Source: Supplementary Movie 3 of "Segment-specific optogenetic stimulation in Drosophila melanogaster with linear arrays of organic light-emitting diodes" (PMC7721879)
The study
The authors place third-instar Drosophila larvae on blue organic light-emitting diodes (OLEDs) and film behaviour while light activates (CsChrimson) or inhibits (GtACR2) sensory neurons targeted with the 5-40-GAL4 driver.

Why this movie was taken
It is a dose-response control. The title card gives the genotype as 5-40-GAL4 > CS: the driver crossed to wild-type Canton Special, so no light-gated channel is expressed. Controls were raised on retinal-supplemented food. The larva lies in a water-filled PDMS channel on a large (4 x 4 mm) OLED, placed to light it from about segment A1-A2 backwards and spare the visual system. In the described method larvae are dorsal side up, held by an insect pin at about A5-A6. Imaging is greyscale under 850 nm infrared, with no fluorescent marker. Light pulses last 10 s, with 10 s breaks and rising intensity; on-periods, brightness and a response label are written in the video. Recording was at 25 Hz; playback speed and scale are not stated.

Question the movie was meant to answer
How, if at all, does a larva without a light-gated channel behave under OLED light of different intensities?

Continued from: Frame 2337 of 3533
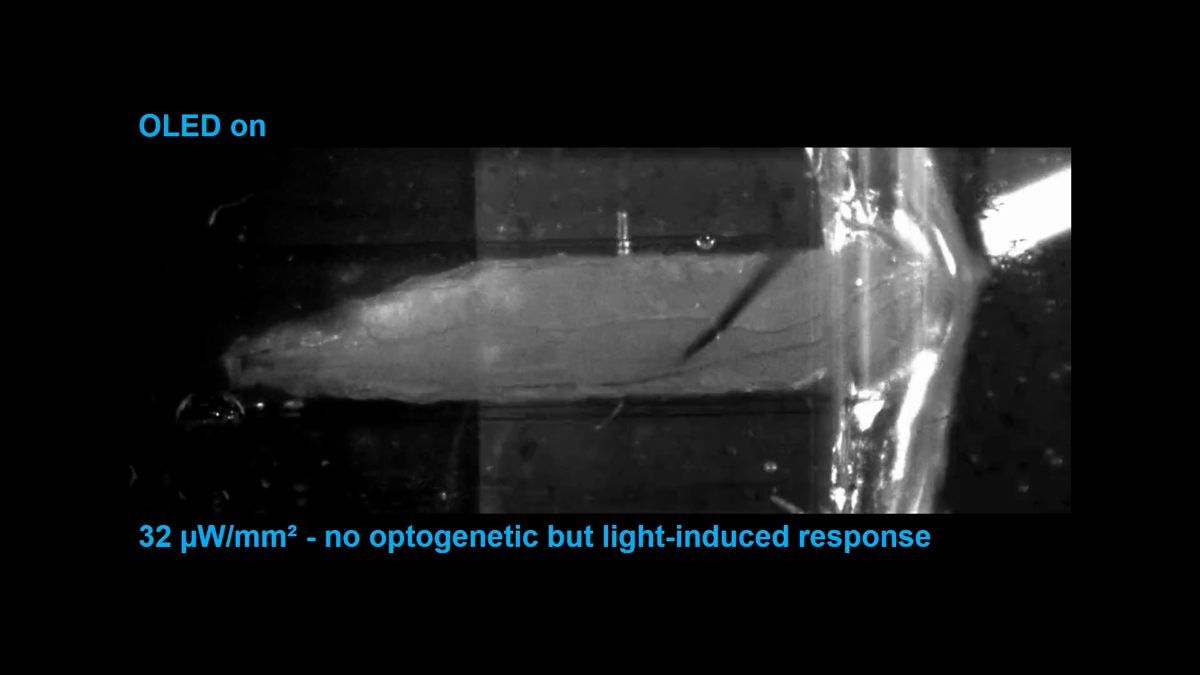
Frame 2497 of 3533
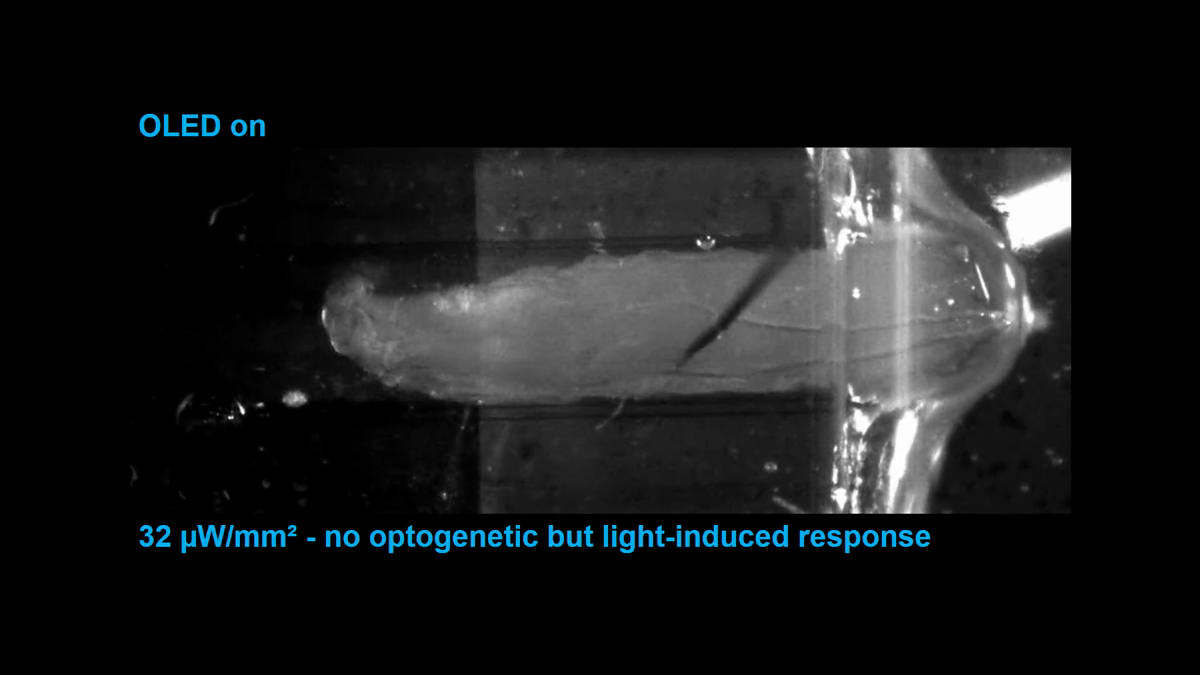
The larva's crawling circuits keep cycling under 32 µW/mm², and after the first couple of seconds they cycle faster. The head pulls back as the tail extends, at the same pace as in the dark, so the stroke that spans light-onset still takes about 4.6 s. The next one, which lies wholly in the light, takes about 3.5 s: the head reaches fully while the tail draws in, and then withdraws again. Earlier pulses brought no comparable shortening between neighbouring strokes. This is the first change that fits the authors' light-induced label, though one stroke cannot exclude a spontaneous change.

At the end, the blunt, wrinkled head curls toward the channel wall opposite the one it reached at light onset. Unequal shortening of left and right anterior muscles probably produces this. It resembles the head casts larvae use when avoiding light (PMC5507455), but the withdrawn head also leant toward this wall in darkness, so the curl alone is weak evidence. The head remains outside the lit zone, so abdominal class IV neurons or scatter to the Bolwig organs could drive a response. Arrest and rolling are absent.

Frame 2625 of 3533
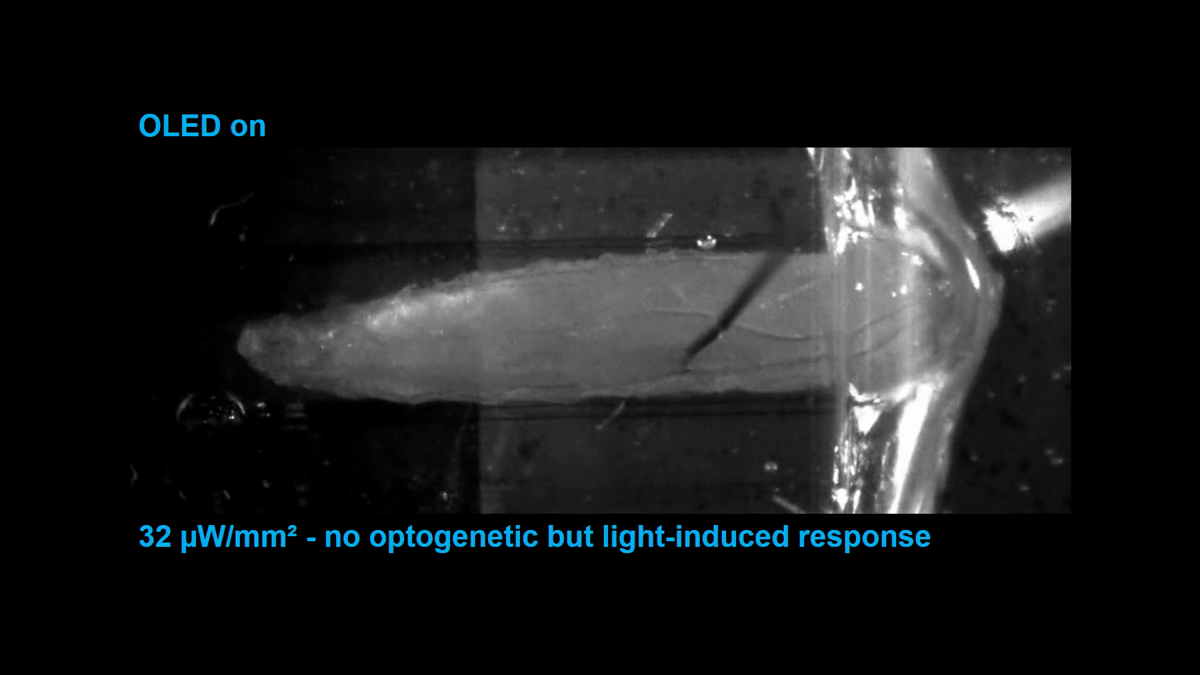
The larva's crawling circuits keep their faster pace under 32 µW/mm², completing a stroke in about 2.8 s, compared with about 4.5 s in the dark break before this pulse. Two successive lit strokes are now shorter than any before, which strengthens the case for light-driven quickening on top of the slow drift. The tail is drawn in less deeply than in the earlier dark strokes, as if each faster stroke uses less posterior shortening.

The curled head straightens and reaches as the tail draws in, then withdraws and curls toward the same wall as the tail goes out. It then sweeps across to the opposite wall within about 0.6 s and extends along it while the tail is still out, with the tail following. A fast wall-to-wall sweep by alternating left and right anterior muscles is a stronger match to a head cast than the curl, since withdrawn heads also leant toward that wall in darkness.

With no opsin, native class IV neurons, scatter to the Bolwig organs or slow warming remain possible drivers. The rhythm persists, without arrest or rolling.

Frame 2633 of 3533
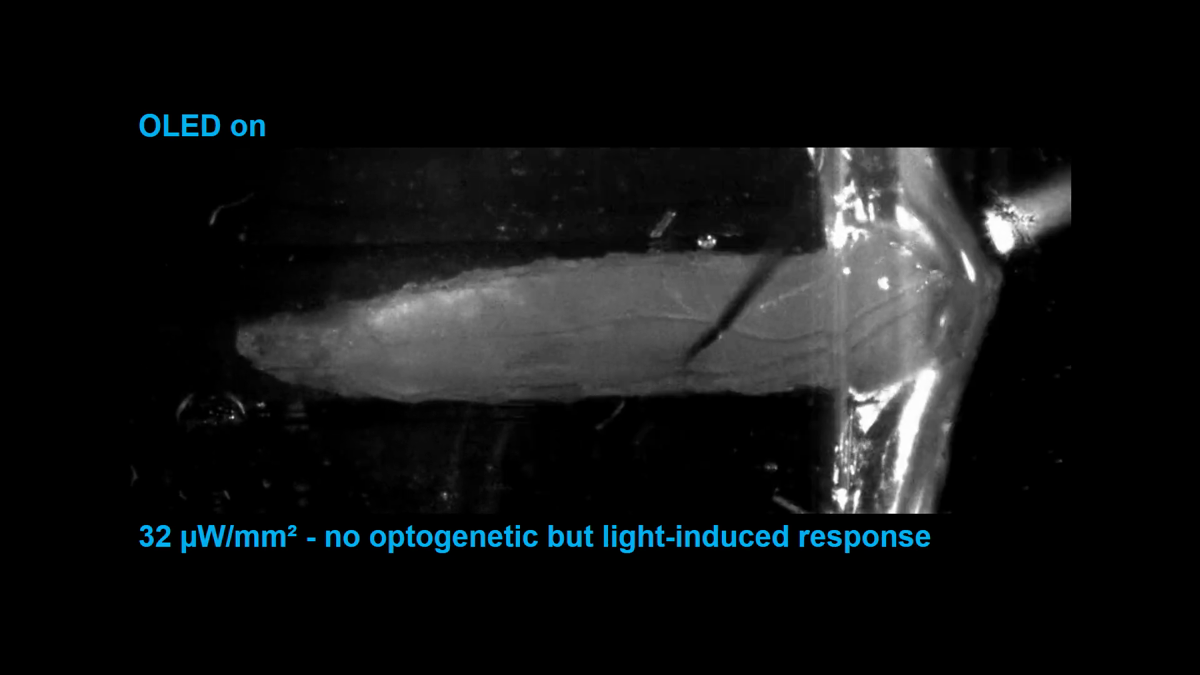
The larva is at the turning point of the stroke it made under light: the tail has just been drawn in, the tracheal trunks are bowed near the pin as posterior muscles compress the body along its length, and the extended head begins to ease back, blunter at the tip. The tail had been moving smoothly inward for nearly a second before this, while the light was still on, and it is now almost stationary at its innermost point.

The illumination boundary has vanished although the "OLED on" label remains, so the light has just gone off. No sudden release, hunch or turn accompanies this, but a few frames cannot exclude a delayed off-response. Because the tail withdrawal was essentially complete before light-off, losing the light did not cause it.

The lit zone lasted 300 frames, as in the earlier pulses. Whether the rhythm slows again in the coming dark is the useful test of a native light response.

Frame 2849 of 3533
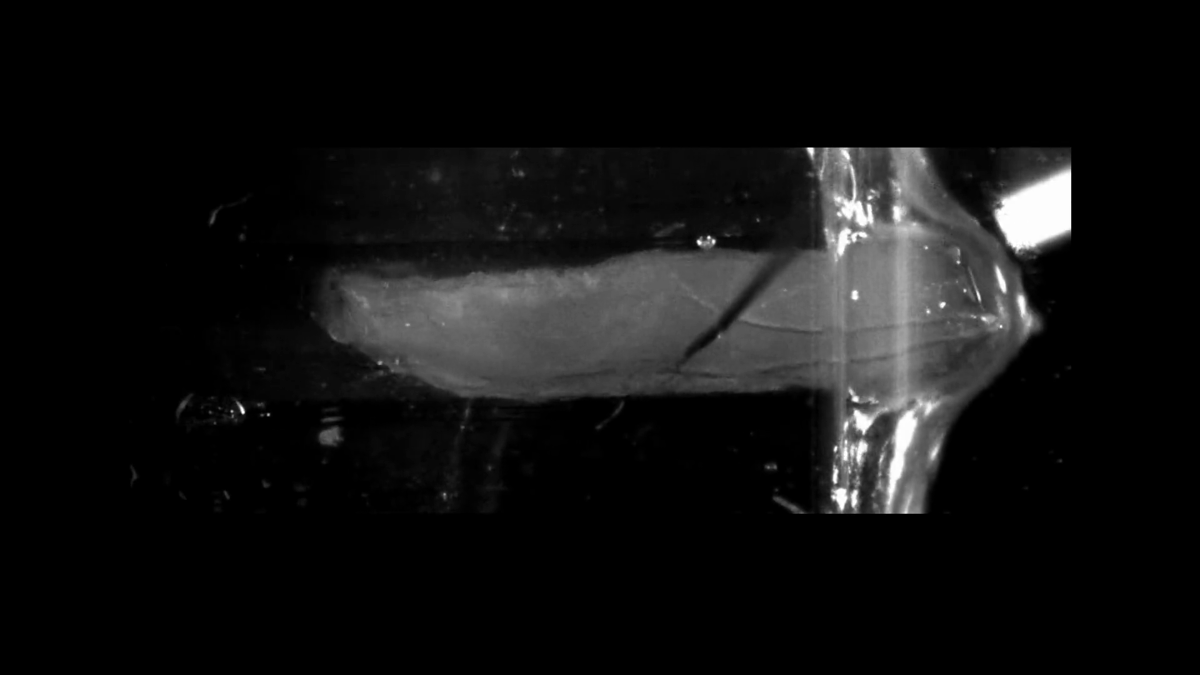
The larva's crawling circuits do not slow down once the light is off. Over this dark break the tail is fully out, drawn in, fully out and drawn in again, with strokes of about 3.0 s, nearly as fast as the 2.8 s reached under 32 µW/mm² and much faster than the 4.5 s of the previous dark break. The quickening thus appeared during bright light and outlasts it. That fits lingering photic arousal or warming, though a spontaneous shift of state that happened to fall in the pulse would look the same.

Sideways head bending also continues without light, now toward both channel walls. Each time the head folds it leans toward one wall, then swings within about a second to the other as it extends. Alternating dominance of left and right anterior muscles would explain this. Casting may therefore be part of the same heightened state rather than a reflex to the light being on.

The head starts each reach while the tail is still out, and the tail follows, so the two ends remain offset. No abrupt off-response is visible.

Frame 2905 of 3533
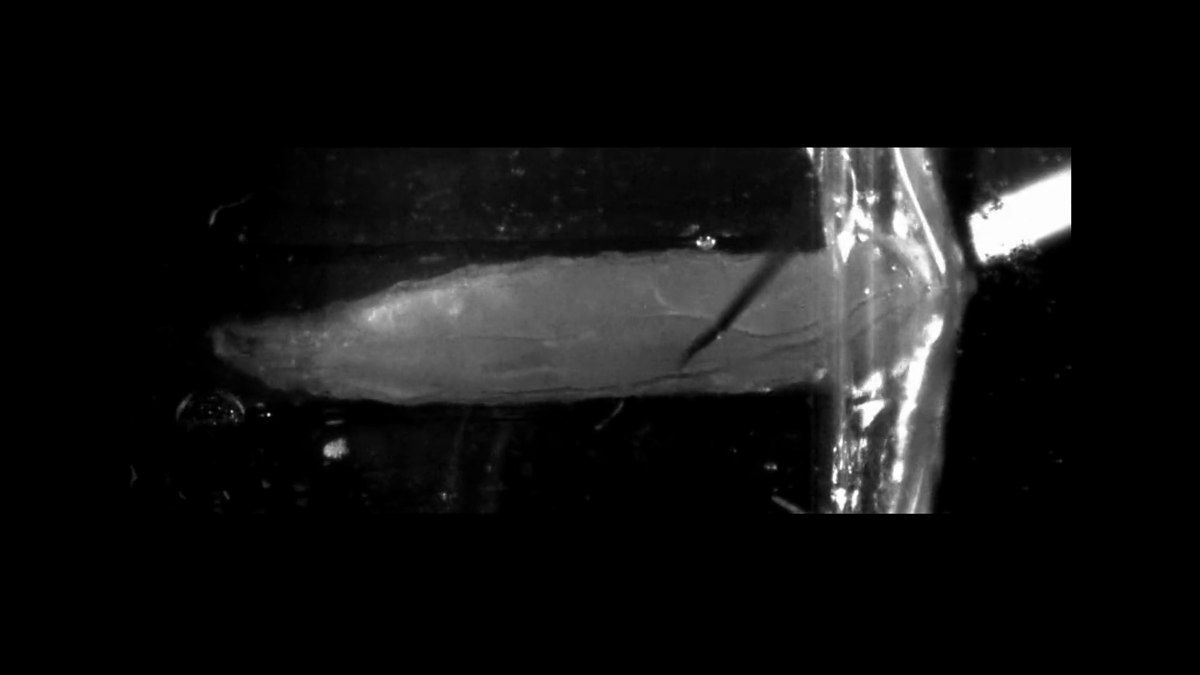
The larva sweeps its head from one channel wall to the other and then makes a full crawling reach, all in the dark. The folded head, curled against one wall, swings across to the opposite wall in about 0.6 s, then straightens as it reaches. Anterior muscles on one side probably relax while those on the other shorten.

Roughly half of the head's gain in reach, including its fastest part, comes while the tail is still almost fully out. The tail then draws in smoothly over about 0.8 s, bowing the tracheal trunks, while the head gains the rest. This fits the two-stage idea: anterior relaxation starts the reach, and posterior contraction helps to complete it, probably by pushing hemolymph and gut forward. Both ends arrive at their furthest forward point together.

So vigorous wall-to-wall casting needs no current illumination, which weakens casting at 32 µW/mm² as a specific response to light being on, although lingering arousal from that pulse remains possible.

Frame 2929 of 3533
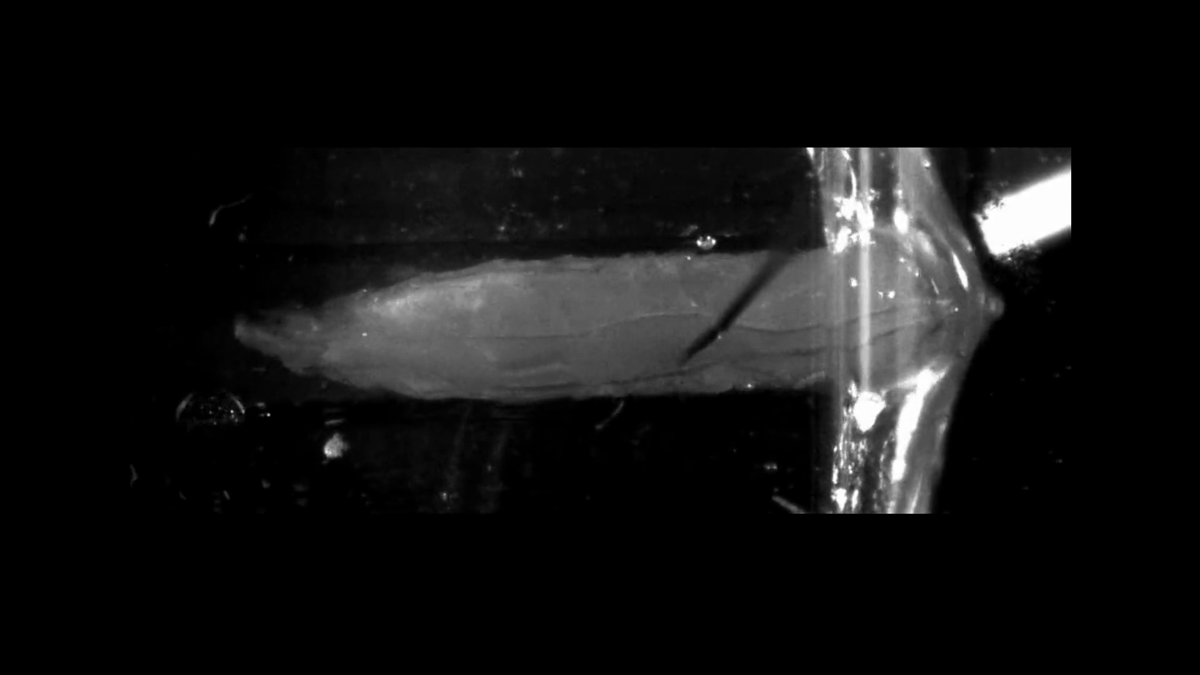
The larva's posterior muscles are now relaxing after the deep withdrawal, so the tail re-extends while the head has only begun to pull back. The tail tip moves steadily outward and returns from its sideways position toward the body axis. The bowed tracheal trunks straighten as the segments around them lengthen, showing that the body itself is elongating behind the pin.

Over the same interval the head retreats less than the tail advances, with most of its retreat late. It stays narrow and extended, without folding. Posterior relaxation before full anterior shortening is the order expected if contraction passes from tail to head, as in forward crawling. No contracted band can be followed across the pinned segments, however, and pressure returning backward from the shortening head could also help to push the tail out.

No light label or illumination boundary is visible, so this is ordinary recovery in the dark. It lacks the preceding side-to-side head sweep, suggesting that casting is intermittent rather than part of every crawling stroke.

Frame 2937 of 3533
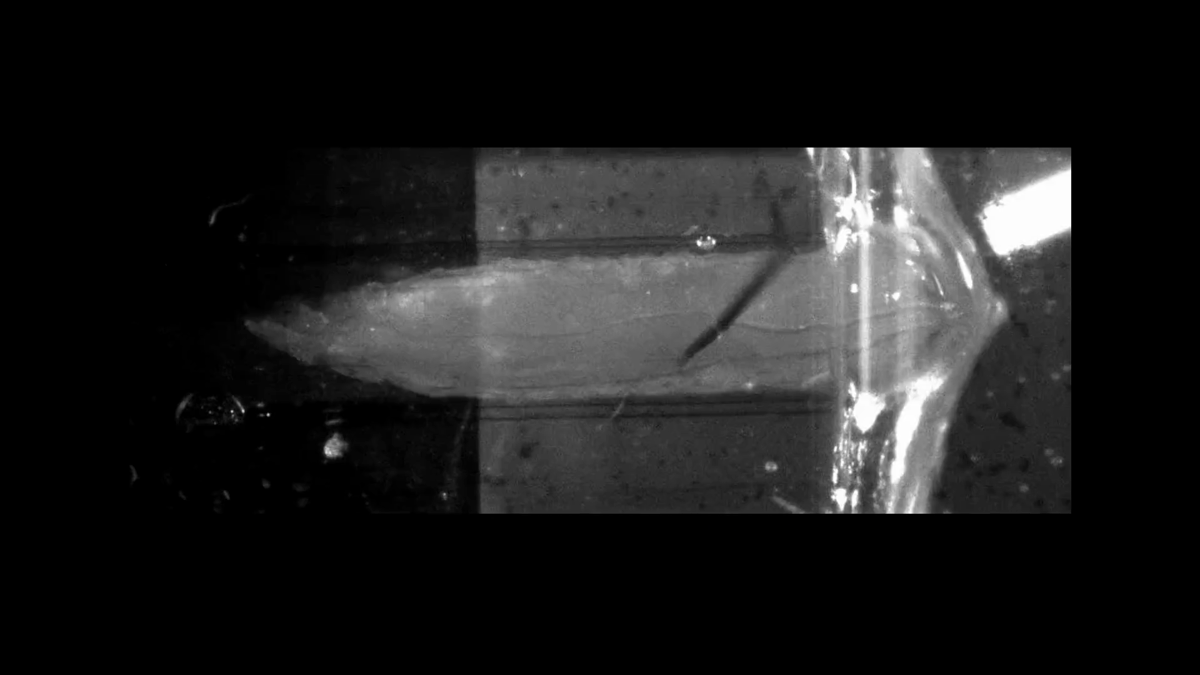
The larva meets the next pulse in mid-stroke, and its crawling circuits simply carry on as the OLED comes on. The head was already easing back and the tail already moving out in the dark. Over these eight frames the mouth-hook end retreats a little further and the tail tip gains slightly, while the pinned segments stay put. Light-onset therefore did not start this head withdrawal, and there is no sudden hunch, freeze, bend or roll. The brighter body wall is OLED light reaching the camera, not a tissue change.

The dose is not yet labelled, but the lit zone stands out strongly and is probably brighter than 32 µW/mm². Its edge falls ahead of the pin, leaving the head and probably the thorax outside. Abdominal class IV neurons are thus lit directly, and the Bolwig organs probably only by scatter. With no opsin, any response would have to be native or thermal, and this interval is too short to rule out a slower one.

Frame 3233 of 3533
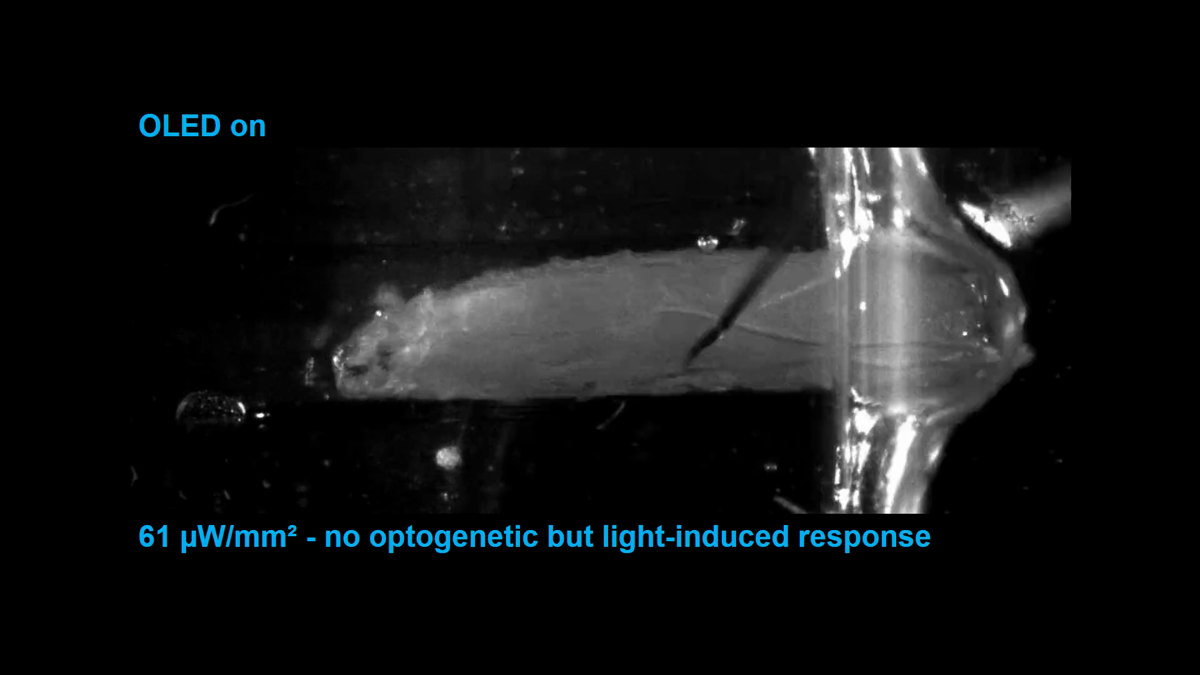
During the 61 µW/mm² pulse the larva's slow crawling gives way to rapid, irregular movement, the clearest change so far. The first stroke is still orderly: the head withdraws, reaches fully as the tail is drawn in, and withdraws again, in about 2.2 s. Some 3 s into the light the head begins to shoot out and back about once a second or faster, with brief, partial tail strokes. In the second half it casts between the walls, and at one point folds back further than at any earlier time, in a short hunch-like posture. The head tip travels about twice as far, both lengthwise and sideways, as in the preceding dark break.

The larva also holds almost still for about 1 s, tail drawn in to one side and head half extended, before casting resumes. There is no longer arrest and no rolling.

This is the best candidate for the authors' light-induced response: probably aversive head casting and escape movement, with left and right anterior muscles contracting unequally. Without opsin, the drive must be native. Very dim blue light suffices for avoidance by casting in free larvae (PMC5507455), so scatter to the Bolwig organs is plausible; class IV neurons usually need stronger light (PMC4786431), but they lie directly in it. The delay of seconds also allows for warming, and earlier dark casting means that light may have amplified an existing state.

The light has now gone off, so whether the fast movement subsides is the next test.

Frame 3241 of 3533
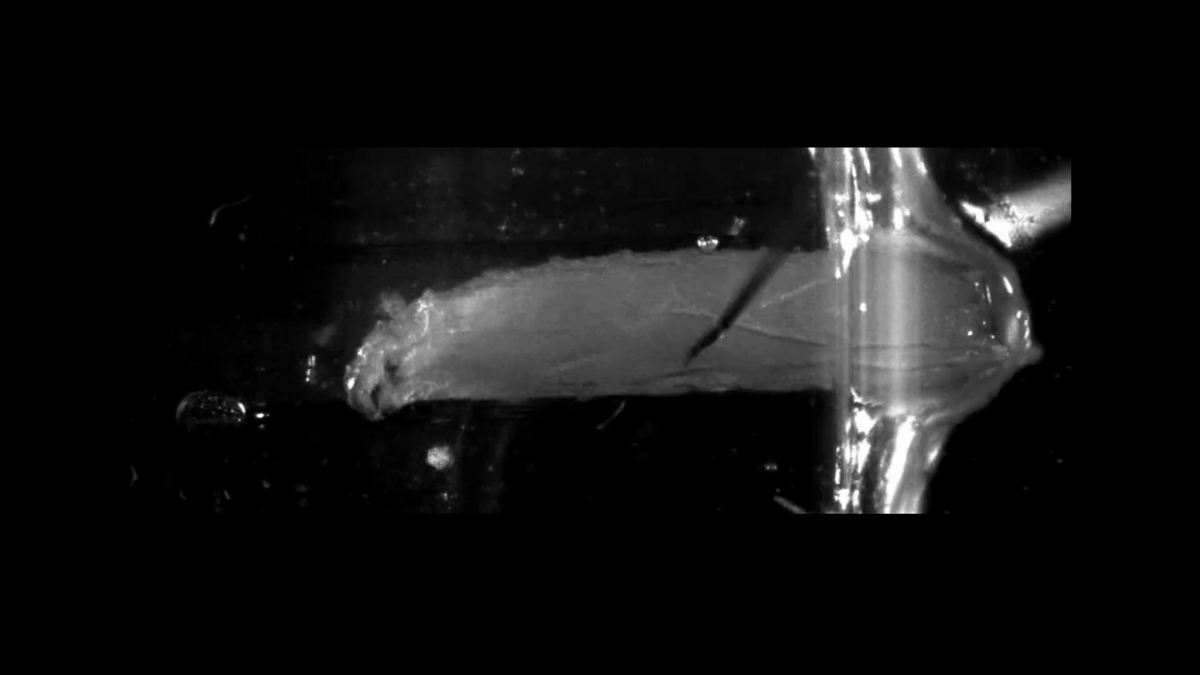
As the light goes off, the larva carries on with the rapid head movements it had been making in the 61 µW/mm² pulse: the head, extended along one wall just before light-off, is pulled back again. The anterior segments shorten and fold, carrying the mouth hooks back and toward the nearer channel wall. The blunt, wrinkled front suggests strong anterior muscle shortening, probably stronger on the side of the bend. The tail tip meanwhile edges a little further out while the pinned segments stay put, as expected if posterior muscles are relaxed and fluid displaced from the shortening head helps to lengthen them.

This retreat begins within a fraction of a second of light-off, so the timing alone cannot exclude a trigger. Similar reversals were occurring every fraction of a second during the light, however, and continuation of that casting is the simpler reading. There is no immediate rebound into slow crawling. Aversive arousal outlasting the pulse is possible, but these eight frames cannot test it.

